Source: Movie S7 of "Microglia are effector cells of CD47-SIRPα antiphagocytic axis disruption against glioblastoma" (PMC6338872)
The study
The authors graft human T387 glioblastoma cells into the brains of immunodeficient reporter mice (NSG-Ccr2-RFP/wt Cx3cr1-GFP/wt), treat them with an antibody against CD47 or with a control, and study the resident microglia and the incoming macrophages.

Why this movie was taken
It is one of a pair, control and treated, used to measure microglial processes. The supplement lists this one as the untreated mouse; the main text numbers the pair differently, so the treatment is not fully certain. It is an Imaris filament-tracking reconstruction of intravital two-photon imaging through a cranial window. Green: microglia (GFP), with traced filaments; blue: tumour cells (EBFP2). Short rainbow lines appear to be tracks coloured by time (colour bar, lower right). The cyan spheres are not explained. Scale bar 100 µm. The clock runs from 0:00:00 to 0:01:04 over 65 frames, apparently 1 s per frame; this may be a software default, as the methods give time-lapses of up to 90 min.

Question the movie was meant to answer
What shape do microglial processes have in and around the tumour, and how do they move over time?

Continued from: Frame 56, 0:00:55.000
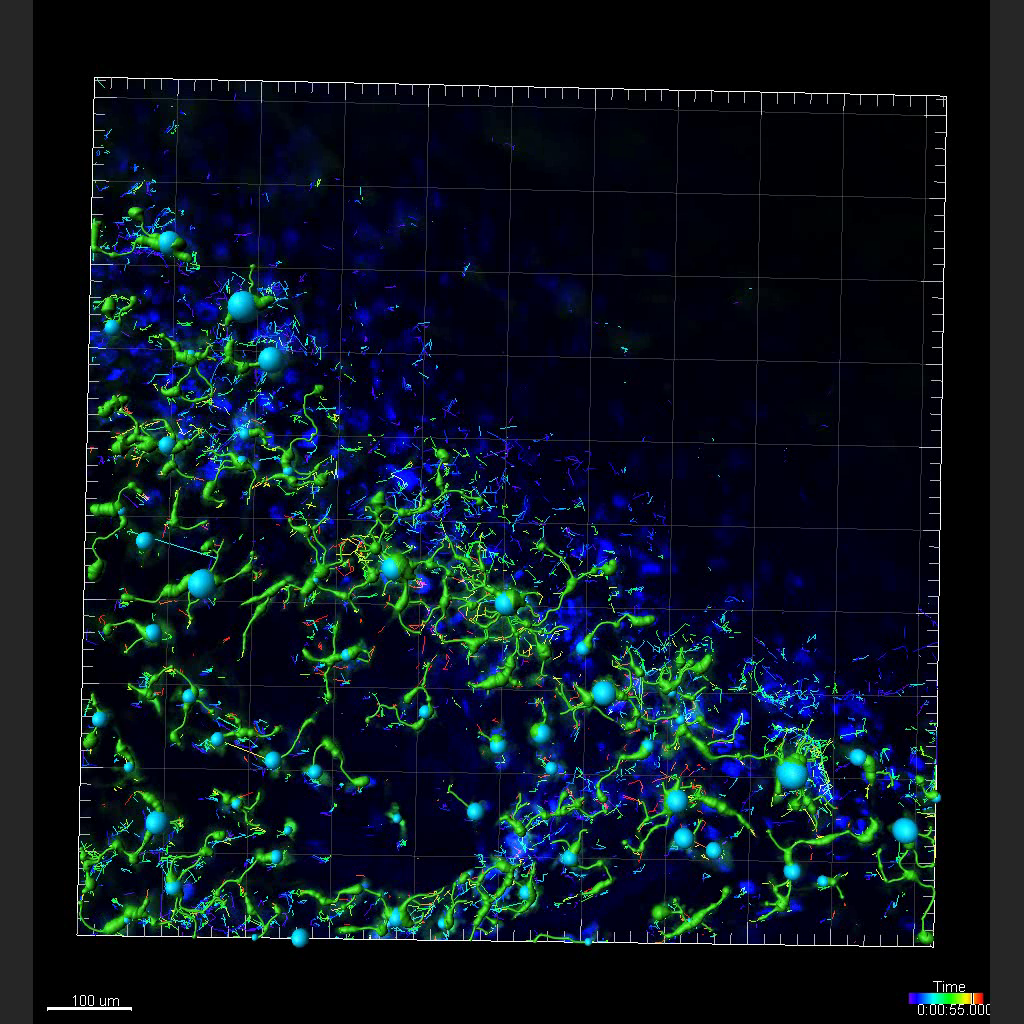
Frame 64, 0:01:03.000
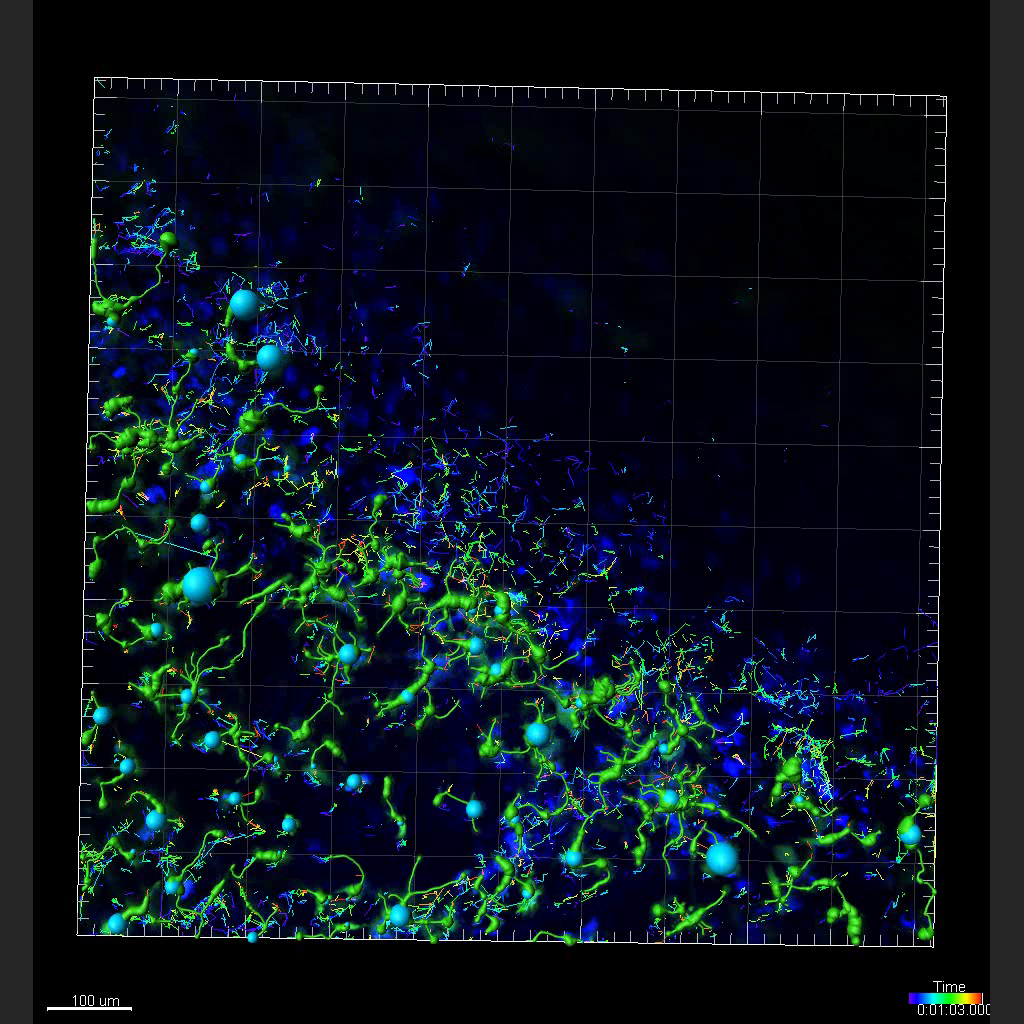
Margin microglia now lose much of their modelled reach on the tumour-facing side, while broad bodies and bushy arbors come up just beyond the margin. In the central cluster and the next bushy cluster along the margin, branches pointing into the graft drop out over several frames, leaving short tracks. Over the same frames thick, GFP-bright bodies strengthen on the tumour-poor side, and one cell there gains a radial arbor. EBFP2 fades beside the lost branches too, so a further shift in focus is likelier than retraction from the tumour or migration out of it; no cell body is seen travelling between the two sites.

The densely branched microglia under the largest sphere repeats its former neighbour's course: the sphere vanishes, a broad body is exposed, and that body shrinks, leaving a reduced arbor, so the persistence I noted was temporary. Nearby, two small spheres give way to one large one within a few frames, too abruptly to be taken for cell fusion or swelling.

In the upper graft margin, one cell's arm switches between neighbours, again a linking error. By the end, bushy margin microglia are convincing, but process speed and directed movement toward tumour cells remain unresolved.

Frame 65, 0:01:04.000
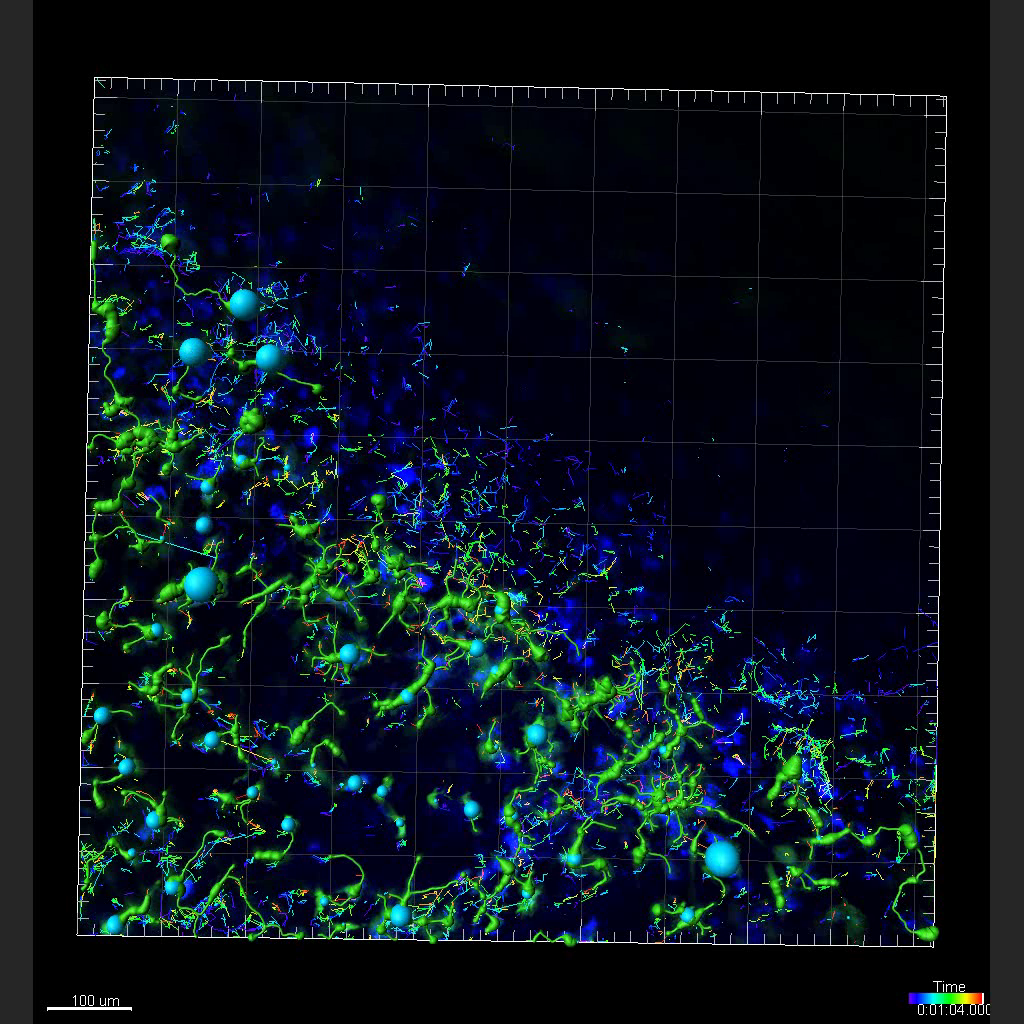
The microglia hold their positions through this last one-frame step, and only the tracing of their processes is redrawn. The bushy margin microglia keep their radial arbors, even where one loses its sphere, so the sphere again says nothing about soma size. At the upper graft margin, the cell whose arm switched earlier is now joined to a different neighbour. A long process linking the central cluster to a cell in tumour-poor tissue splits, leaving both ends in place. No microglial process could regrow or sever over such distances within one frame, so these are linking errors.

Near the field edge beyond the margin, one thick microglia loses its trace while faint GFP remains at its site, so it probably fell below detection rather than dying. This loss lies outside the graft, so the tumour-side losses are only part of the pattern. Branched microglia have been present at the margin throughout, but not always the same ones: arbors on its tumour-poor side have replaced several that faded on its tumour-facing side. The recording therefore documents microglial shape at the margin; it cannot establish process speed, directed movement or any CD47 effect.

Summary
Microglia normally keep their somata in place while actin-driven processes sample the surrounding tissue. At 0:00, sparse, stubby or few-branched microglia lie within the EBFP2-positive graft, and bushier cells lie along its margin and beyond it. To about 0:32, most bodies hold position while the software joins and separates neighbours over hundreds of micrometres, too far and too abruptly for process growth.

The main change is in which cells are seen. Deep in the graft, tumour cells and traced microglia dim together to about 0:12, recover together by about 0:20, and then fade; the last deep traces go by 0:40. The margin follows mainly from 0:40 to 0:47 and after 0:55. On the tumour-poor side both EBFP2 and GFP rise, and by 1:04 a dense arbor stands where the opening frame showed mainly late-coded tracks. Loss on one side, gain on the other and an early recovery fit a drifting or tilting focal plane, not bleaching; the field also slides sideways by about 20 µm. Migration or remodelling could contribute, but I saw no cell's continuous journey, death, division or engulfment.

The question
The movie answers the shape question partly and the movement question hardly at all. At 0:00 and 0:16, modelled microglia in the graft have few, long or stubby branches, whereas many margin cells have dense radial arbors; beyond it, both sparse and bushy forms occur. This resembles another glioma model, with amoeboid cells in the core and thick branches at the periphery (PMC9798303). The longest tumour branches are probably several linked cells, and dim GFP may hide fine processes.

Branch tips and short tracks suggest local surveillance, but losses and gains of arbors mix possible movement with refocusing and retracing. Speed and direction cannot be measured with an uncertain clock. The paired movie does not rescue the treatment comparison: it is a closer view traced only within one square, and its microglia and tumour cells are also replaced in view as it runs.

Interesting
First, the detected microglia shift from graft toward tumour-poor tissue, and early-coded tracks lie more on the tumour side, late-coded ones opposite. Relocation or altered Cx3cr1 expression could do this, but EBFP2 shifts the same way, so focal drift is likelier. A depth series read as time is less likely, because the same tumour cells dim and come back. Confidence is high in the shift, low in a biological cause. Metadata, raw stacks and a fixed vascular reference would test it.

Second, a microglia at the upper graft margin keeps a body in nearly the same place from 0:00 to 1:04 while its modelled arbor shrinks greatly. It may withdraw branches during activation; confidence is low because GFP around it also falls by about a third. Membrane-labelled microglia, manually traced in registered stacks, could distinguish these.

Third, a curved strip beyond the main margin contains elongated microglial arbors and EBFP2-like signal, notably at 0:16 and 0:40. Tumour cells and microglia may share a vessel or fibre tract. Confidence is moderate for alignment, low for the structure. Intravascular dextran and myelin or collagen imaging would test it.

